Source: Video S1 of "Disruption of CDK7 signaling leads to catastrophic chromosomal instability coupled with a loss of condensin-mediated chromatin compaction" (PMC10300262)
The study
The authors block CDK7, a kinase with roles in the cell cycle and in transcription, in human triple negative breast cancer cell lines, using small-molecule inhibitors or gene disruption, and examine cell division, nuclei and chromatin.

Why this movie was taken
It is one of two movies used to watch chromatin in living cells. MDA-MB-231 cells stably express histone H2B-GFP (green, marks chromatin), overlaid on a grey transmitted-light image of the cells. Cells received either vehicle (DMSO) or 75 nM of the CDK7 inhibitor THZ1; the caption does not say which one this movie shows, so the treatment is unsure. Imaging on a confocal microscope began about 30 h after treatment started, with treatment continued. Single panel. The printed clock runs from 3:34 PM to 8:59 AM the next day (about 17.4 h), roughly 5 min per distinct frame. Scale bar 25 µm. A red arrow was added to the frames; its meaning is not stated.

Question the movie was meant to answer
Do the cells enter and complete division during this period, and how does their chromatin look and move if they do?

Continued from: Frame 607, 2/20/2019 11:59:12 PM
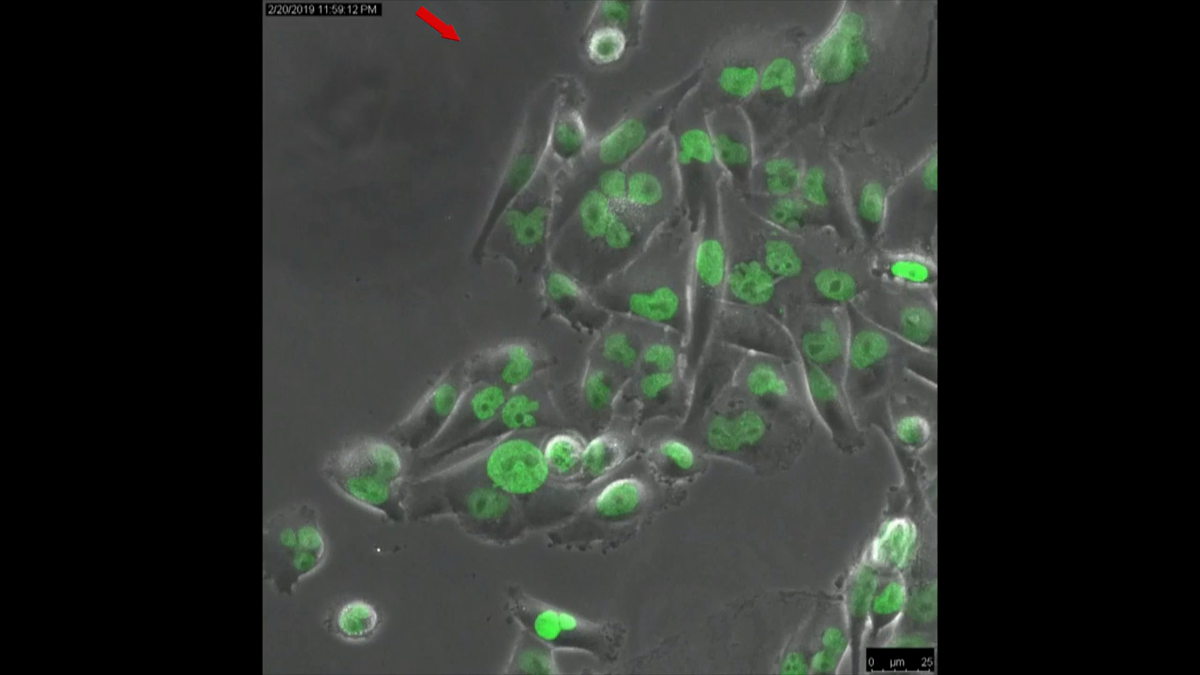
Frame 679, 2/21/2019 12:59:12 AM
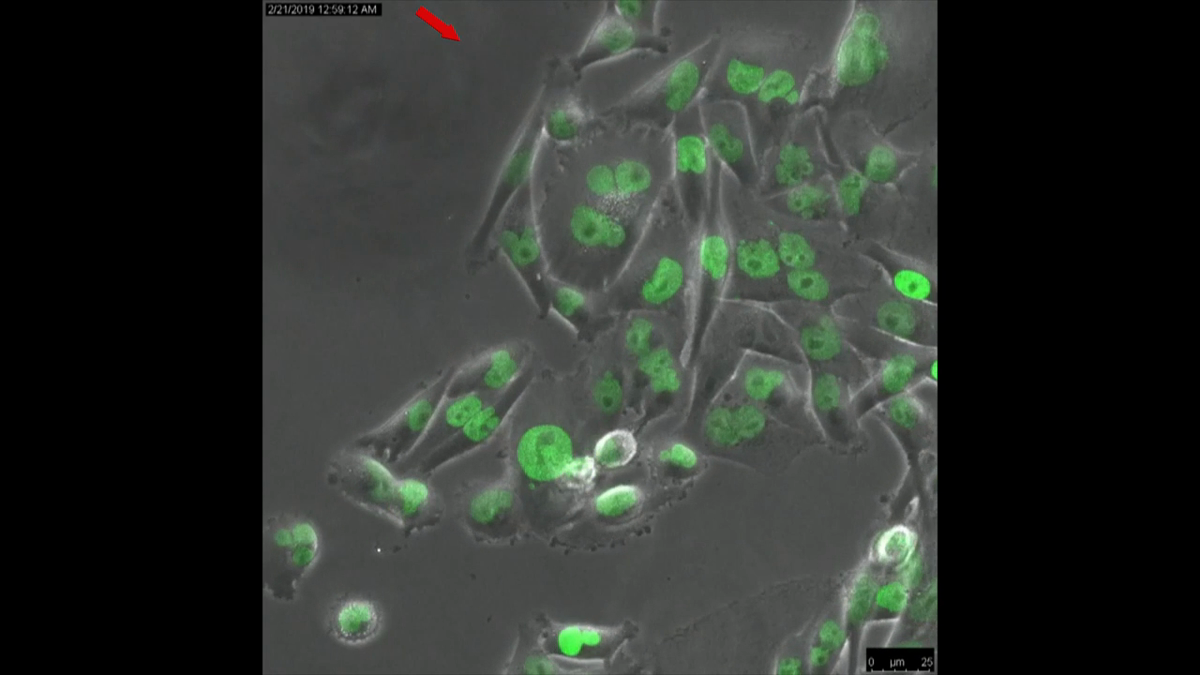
The cell beside the large folded nucleus was entering mitosis, and it now separates its chromosomes. Its H2B-GFP stays clumped within a tightly rounded cell through 12:29, with no clear edge-on plate, perhaps because the plate faces us. By 12:39 two compact sets lie in separate rounded lobes, so anaphase and furrowing occurred within about 10 minutes, roughly 50 minutes after rounding. The daughters then become ragged and bleb beside the large nucleus; by 12:59 their chromatin is hard to distinguish, so abscission, fusion or death cannot be judged.

The rounded cell at the top flattens from 12:29 with diffuse chromatin, so its rounding was a reversible loss of adhesion. The very bright cell at the right spreads and shows an oval nucleus with a dark, nucleolus-like hole, supporting high H2B-GFP expression rather than pyknosis there.

The multinucleated cell's ring opens into two nuclear groups flanking its granular centre. Its chromatin stays uncondensed, suggesting cytoskeletal repositioning during interphase.

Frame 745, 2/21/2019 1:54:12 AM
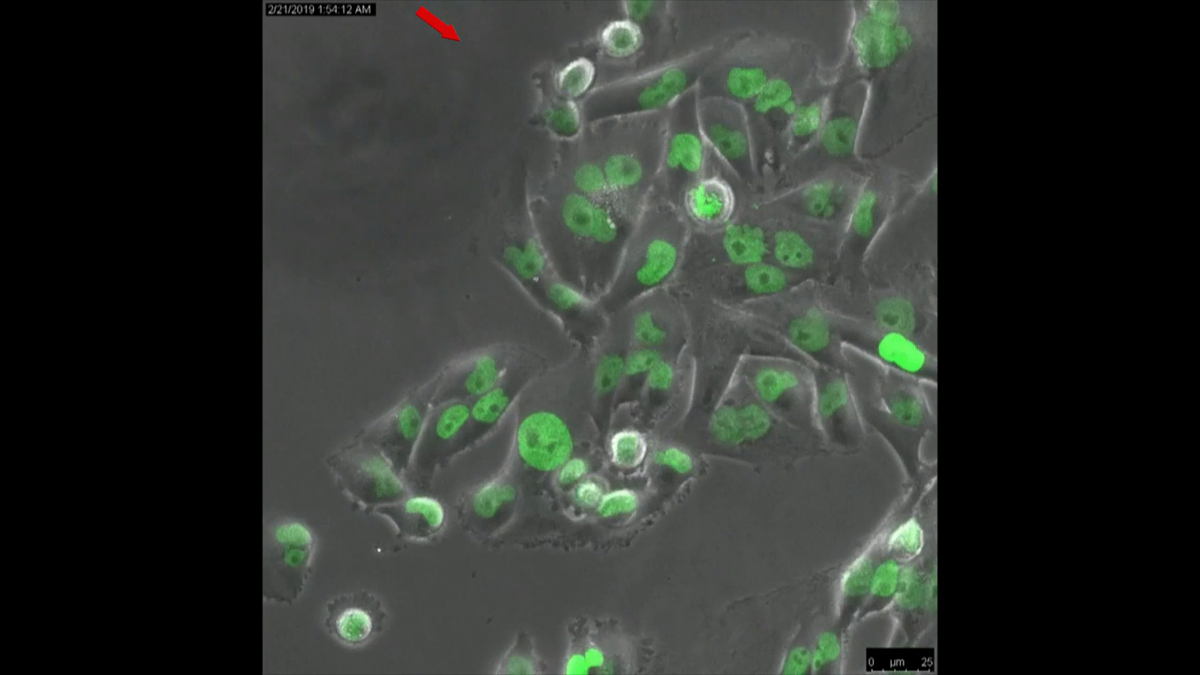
Another cell commits to mitosis here. The spindle-shaped cell in the central group keeps its long tail until 1:14, then retracts it by 1:24 and rounds up around a still smooth-edged nucleus at 1:34. By 1:54 its H2B-GFP has broken into coarse, irregular clumps, probably prometaphase after nuclear envelope breakdown. So adhesion is released well before chromatin clumps, as expected when rising CDK1 activity dismantles focal adhesions and stiffens the cortex, though plate and anaphase are still to come.

Beside the large folded nucleus, two small bodies with their own compact nuclei become distinguishable. They are probably the daughters I could not separate at 12:59, which makes fusion less likely, although neighbours crowd them.

At the top, the cell that rounded and flattened earlier rounds again by 1:44 without a plate. By 1:54 the slender cell flanking the multinucleated one has gone from its place and a rounded cell lies above, probably the same cell recoiling after detachment. The multinucleated cell stays in interphase.

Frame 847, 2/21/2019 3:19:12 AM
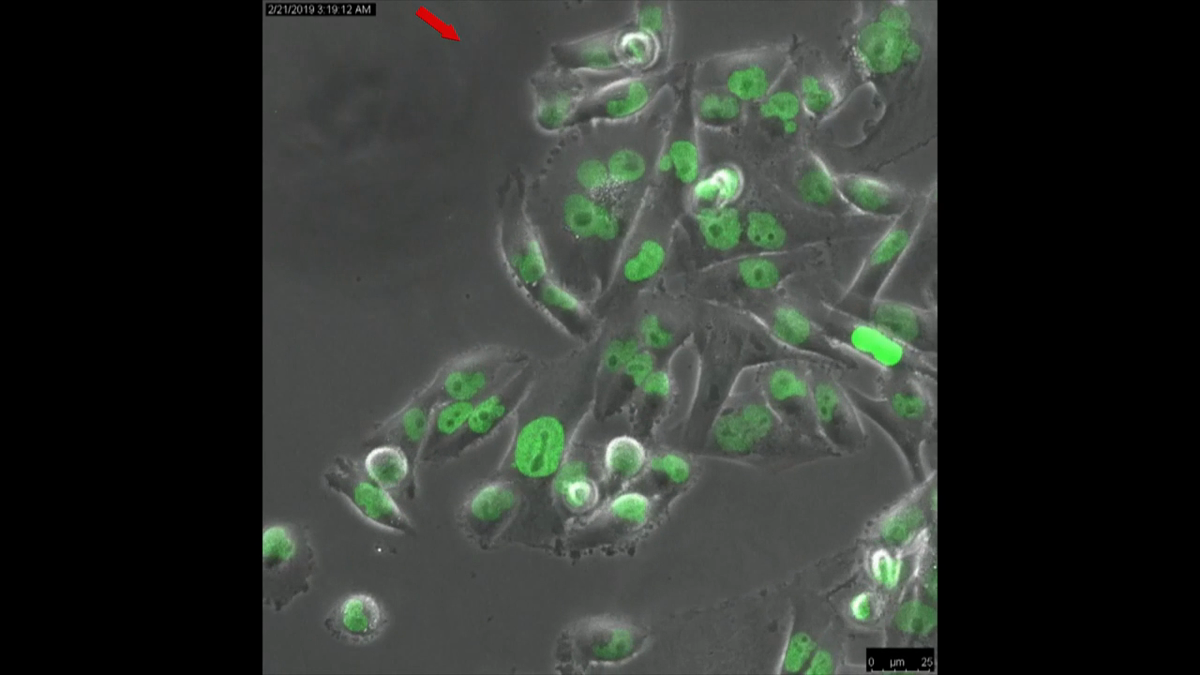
Two more cells leave mitosis and a third lines up its chromosomes, so the machinery that separates chromosomes and cleaves the cell is still working nearly twelve hours into the movie. The central cell gathers its clumped H2B-GFP into a compact disc by 2:19, probably a metaphase plate seen face-on, and two chromatin sets appear by 2:24 and lie in separate lobes by 2:34, about 45 to 50 minutes after rounding. The lobes then crowd together, but two distinct nuclei remain at 3:19, favouring apposed daughters over furrow regression. At the lower right, a cell rounds with clumped chromatin by 2:14 and parts two clear sets by 2:59; by 3:04 each lies in its own rounded body, so furrowing is fast.

The topmost cell, round since 1:44 with diffuse chromatin, gathers a compact bar by 3:04, so it has entered mitosis more than an hour after letting go. Beside it, the recoiled slender cell simply flattens again with a diffuse nucleus, and a lower-left cell has just rounded without a plate. The large nucleus elongates around a deep dark groove, probably a fold, without clear mitotic condensation. The very bright lower cell leaves the field, so its fate stays open.

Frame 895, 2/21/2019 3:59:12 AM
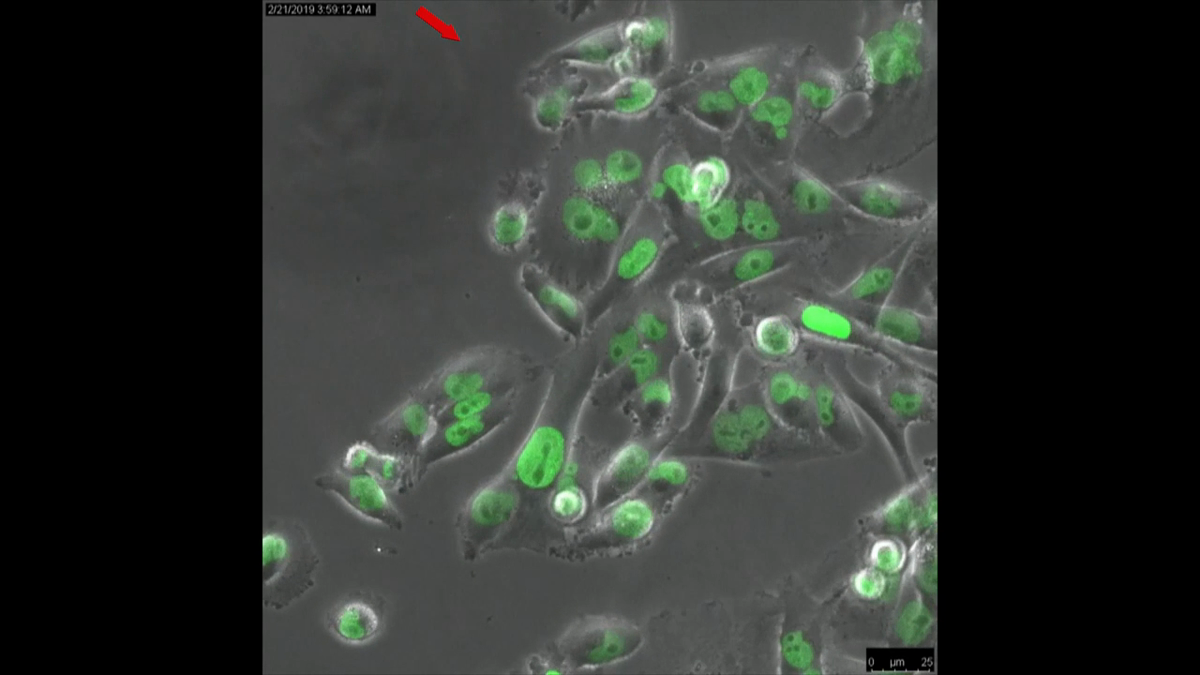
Two more cells complete chromosome separation within these 40 minutes. The topmost cell keeps a compact bar of H2B-GFP until 3:29; by 3:34 its chromatin lies in two blebbing lobes, and by 3:44 in two small round bodies, as expected for anaphase and furrowing. Separation comes nearly two hours after it rounded but only about 30 minutes after its chromatin became compact, so the long wait was probably lost adhesion before mitosis, not a mitotic arrest. The lower-left cell, which had rounded without a plate, was entering mitosis after all: its chromatin gathers into a bar by 3:29, parts into two sets by 3:54 and lies in two pinched lobes by 3:59. That quick step again points to prompt cohesin cleavage and cyclin B loss; abscission is unresolved in both.

Other cells only change adhesion. A slender cell flanking the multinucleated one snaps into a ball by 3:39, leaving ragged remnants, probably recoiling as adhesions fail, while a cell near the large folded nucleus flattens with diffuse chromatin. Beside the very bright nucleus, a cell rounds by 3:59 without a plate, so mitotic entry is only possible. An apparently unlabelled neighbour contracts and blebs, its fate unclear.

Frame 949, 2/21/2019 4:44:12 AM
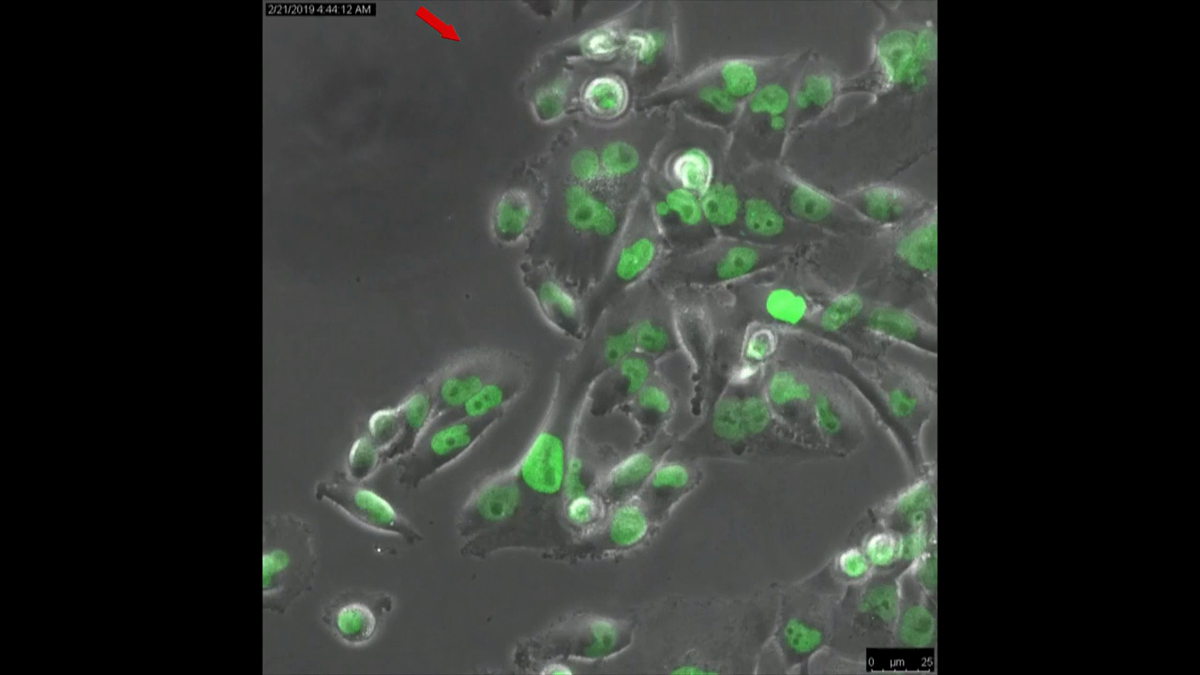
Another cell commits to mitosis while recent daughters settle. A long, flattened cell lying above the multinucleated one draws in its ends from 4:04 and is round by 4:29, and by 4:44 its H2B-GFP has gathered into coarse, bright clumps. It is probably in prometaphase, with rounding closely coupled to condensation, unlike the topmost cell that waited over an hour. The lower-left pair stands apart by 4:04 and becomes two elongated bodies with dimmer chromatin, supporting effective cytokinesis and mitotic exit.

The cell rounded beside the very bright nucleus keeps mottled chromatin until 4:34, then becomes small and angular by 4:44 with a bright body below. I cannot find two chromatin sets, so re-adhesion, division or collapse all remain possible. The very bright nucleus itself shortens from a bar into a notched but single mass, probably released from confinement in a narrow cell.

The unlabelled blebbing cell smooths and re-spreads, arguing against death. The balled-up slender cell also flattens somewhat, so its loss of adhesion was at least partly reversible.

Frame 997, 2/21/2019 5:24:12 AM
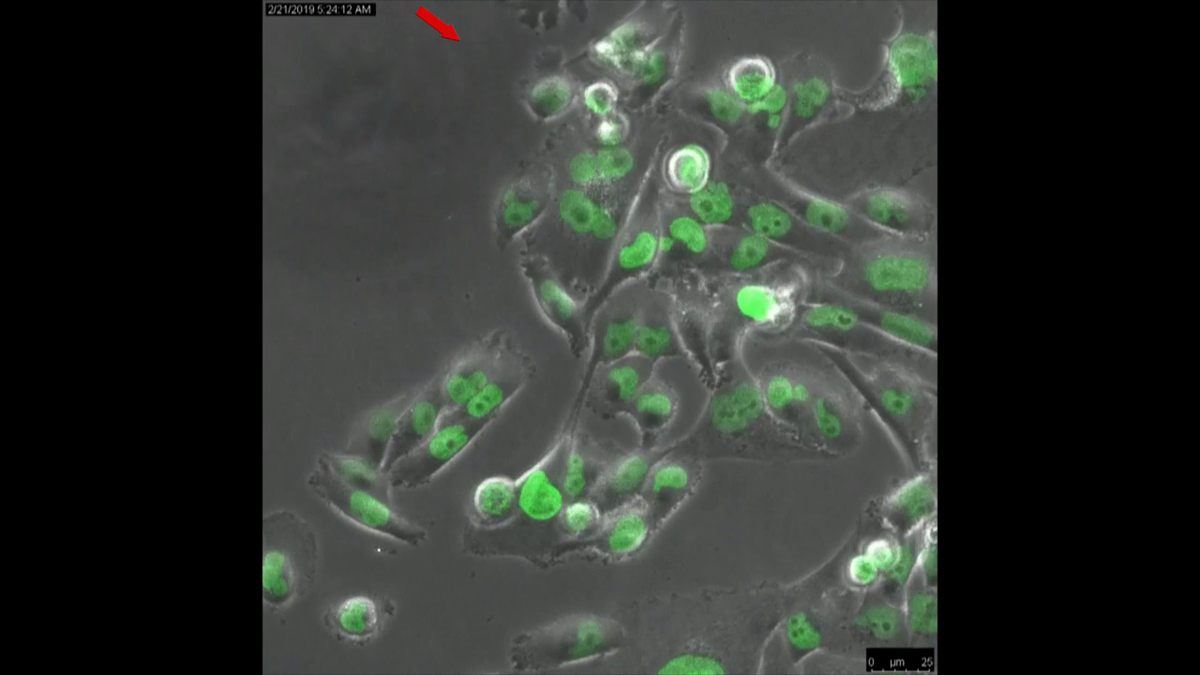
The cell above the multinucleated one, in prometaphase at 4:44, now divides. Its H2B-GFP stays gathered in a round cell through 5:04, forms two parallel bars by 5:09 and lies in two pinched lobes by 5:14. Anaphase thus comes about 40 minutes after it became fully round, so spindle checkpoint release and furrowing remain prompt this late in the movie; abscission is unresolved.

The cell left of the large folded nucleus rounds between 5:09 and 5:24, and its clear nucleolar hole gives way to mottled chromatin, probably early mitotic condensation. A cell in the upper-right cluster rounds by 5:24 with patchy chromatin, so it may also be entering mitosis.

The very bright cell contracts and blebs from 5:04 around smooth chromatin with no plate, which could be lost adhesion or dying. The small angular cell beneath it disappears as a distinct body by then and may contribute to the blebbing mass, leaving its fate open. The lower-left daughters flatten further, completing re-adhesion.

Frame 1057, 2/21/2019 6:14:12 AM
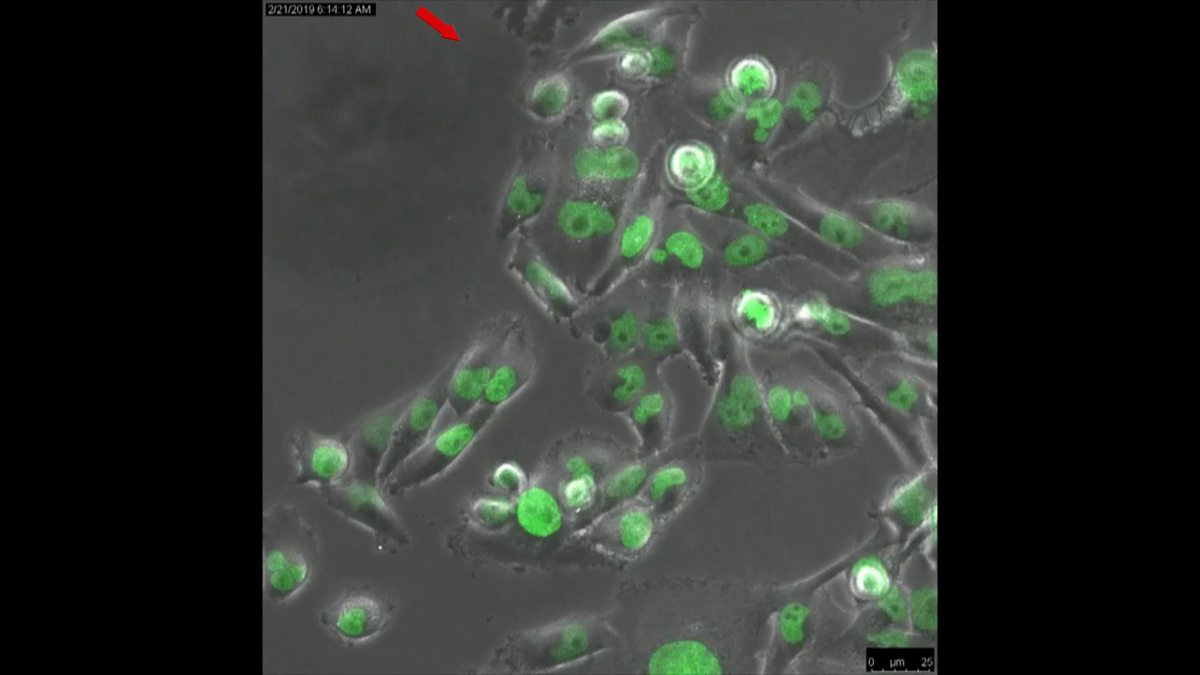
The very bright cell beside the slender ones is entering mitosis, so my suggestion of lost adhesion or dying now looks wrong. Its H2B-GFP stays smooth until 5:39, then turns jagged by 5:49 as the cell becomes tightly round, and remains an irregular, armed clump at 6:14. That fits CDK1-driven condensation and prometaphase, here following contraction by about 45 minutes, though its fate is still open.

The cell left of the large nucleus completes chromosome separation: a plate at 5:39, two parallel sets at 5:49 and two bodies by 5:54, roughly 25 to 40 minutes after rounding. Furrowing is again fast. The rounded upper-right cell condenses to coarse clumps by 5:39 but reaches no anaphase by 6:14, so it may be slower.

A long tail thins and disappears above the large nucleus, which becomes smoothly oval, perhaps as tension falls. At the lower right, the two round daughters of the 2:59 anaphase slide over each other between 5:34 and 5:54. Their outlines become concentric, so overlap explains the single outline better than furrow regression, which cannot yet be excluded.

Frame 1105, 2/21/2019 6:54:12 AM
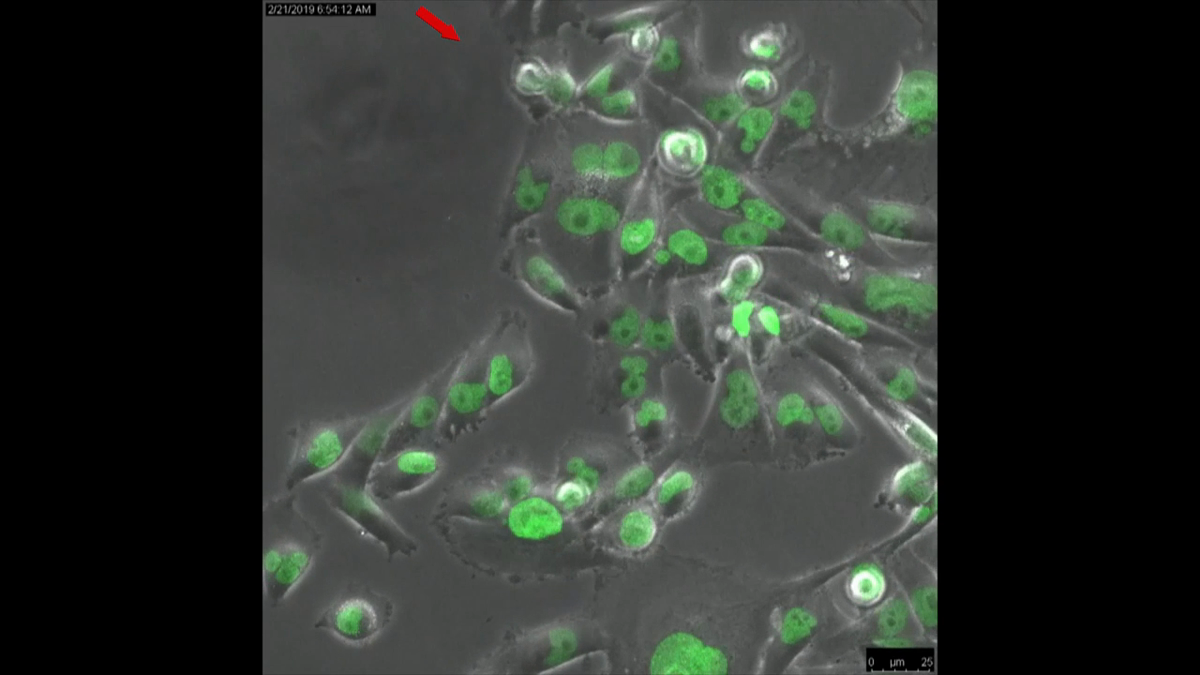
The two cells left in prometaphase now both complete chromosome separation, so the very bright cell's fate is settled: it was dividing. Its clumped H2B-GFP persists through 6:24, parts into two parallel sets by 6:34 and moves further apart by 6:39. The cell blebs, and by 6:54 two compact masses lie side by side, with no obvious bridge. Condensation to anaphase takes about 45 minutes. The upper-right cell stays clumped until 6:39, separates by 6:44 and is two round bodies by 6:54, about 80 minutes after rounding. This longer delay probably reflects slower kinetochore attachment keeping APC/C restrained, but one slow cell says little about treatment.

The earlier daughters near the top, and those beside the large nucleus, flatten with dimmer, broader nuclei, supporting mitotic exit and effective cytokinesis. A dim, rounded body beside the bright daughters is probably a neighbour, perhaps the small cell I had lost. The round cell between these two divisions needs no new mitosis to explain it: it is what became of the daughters of the 2:24 anaphase, which closed up into one round outline by about 4:30 and have not re-spread. Stacked sisters or a regressed furrow would both look like this.

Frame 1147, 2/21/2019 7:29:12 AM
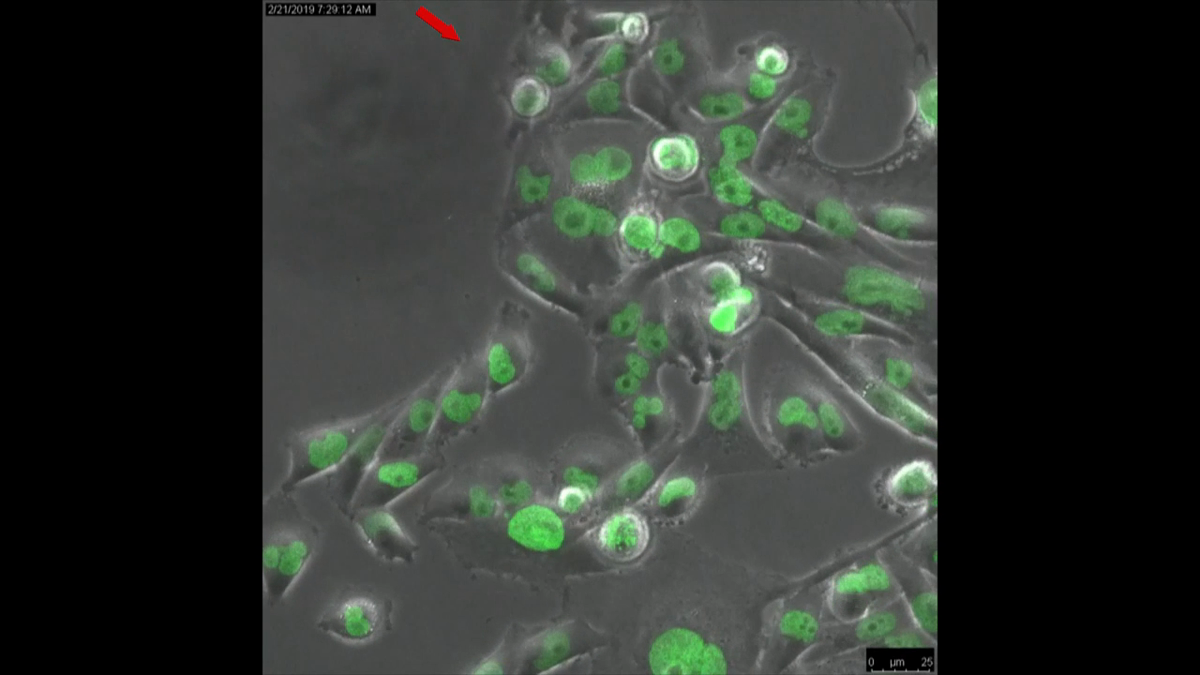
Mitotic entry continues, while recent daughters differ in how well they settle. The cell beside the large folded nucleus tightens into a sphere around a smooth nucleus until 7:14; by 7:24 its H2B-GFP has broken into coarse clumps, still without a plate at 7:29. That abrupt change fits CDK1-driven condensation and prometaphase. A cell flanking the multinucleated one rounds and blebs by 7:29, but its smooth nucleus leaves entry only possible.

The very bright sister chromatin masses stay apart until about 7:19, then lie against each other within what looks like one rounded outline. The furrow may have regressed, leaving a binucleate cell, but crowded daughters overlapping the dim neighbour would look similar. Of the upper-right daughters, one flattens with a broader nucleus while its sister stays round, so re-adhesion is uneven.

At the lower right, the stacked daughters of the 2:59 anaphase flatten from 7:19, and two chromatin lobes come into view side by side by 7:29. No new division is needed, and the sisters probably had kept separate nuclei. The round pair left by the 2:24 anaphase still shows no re-spreading.

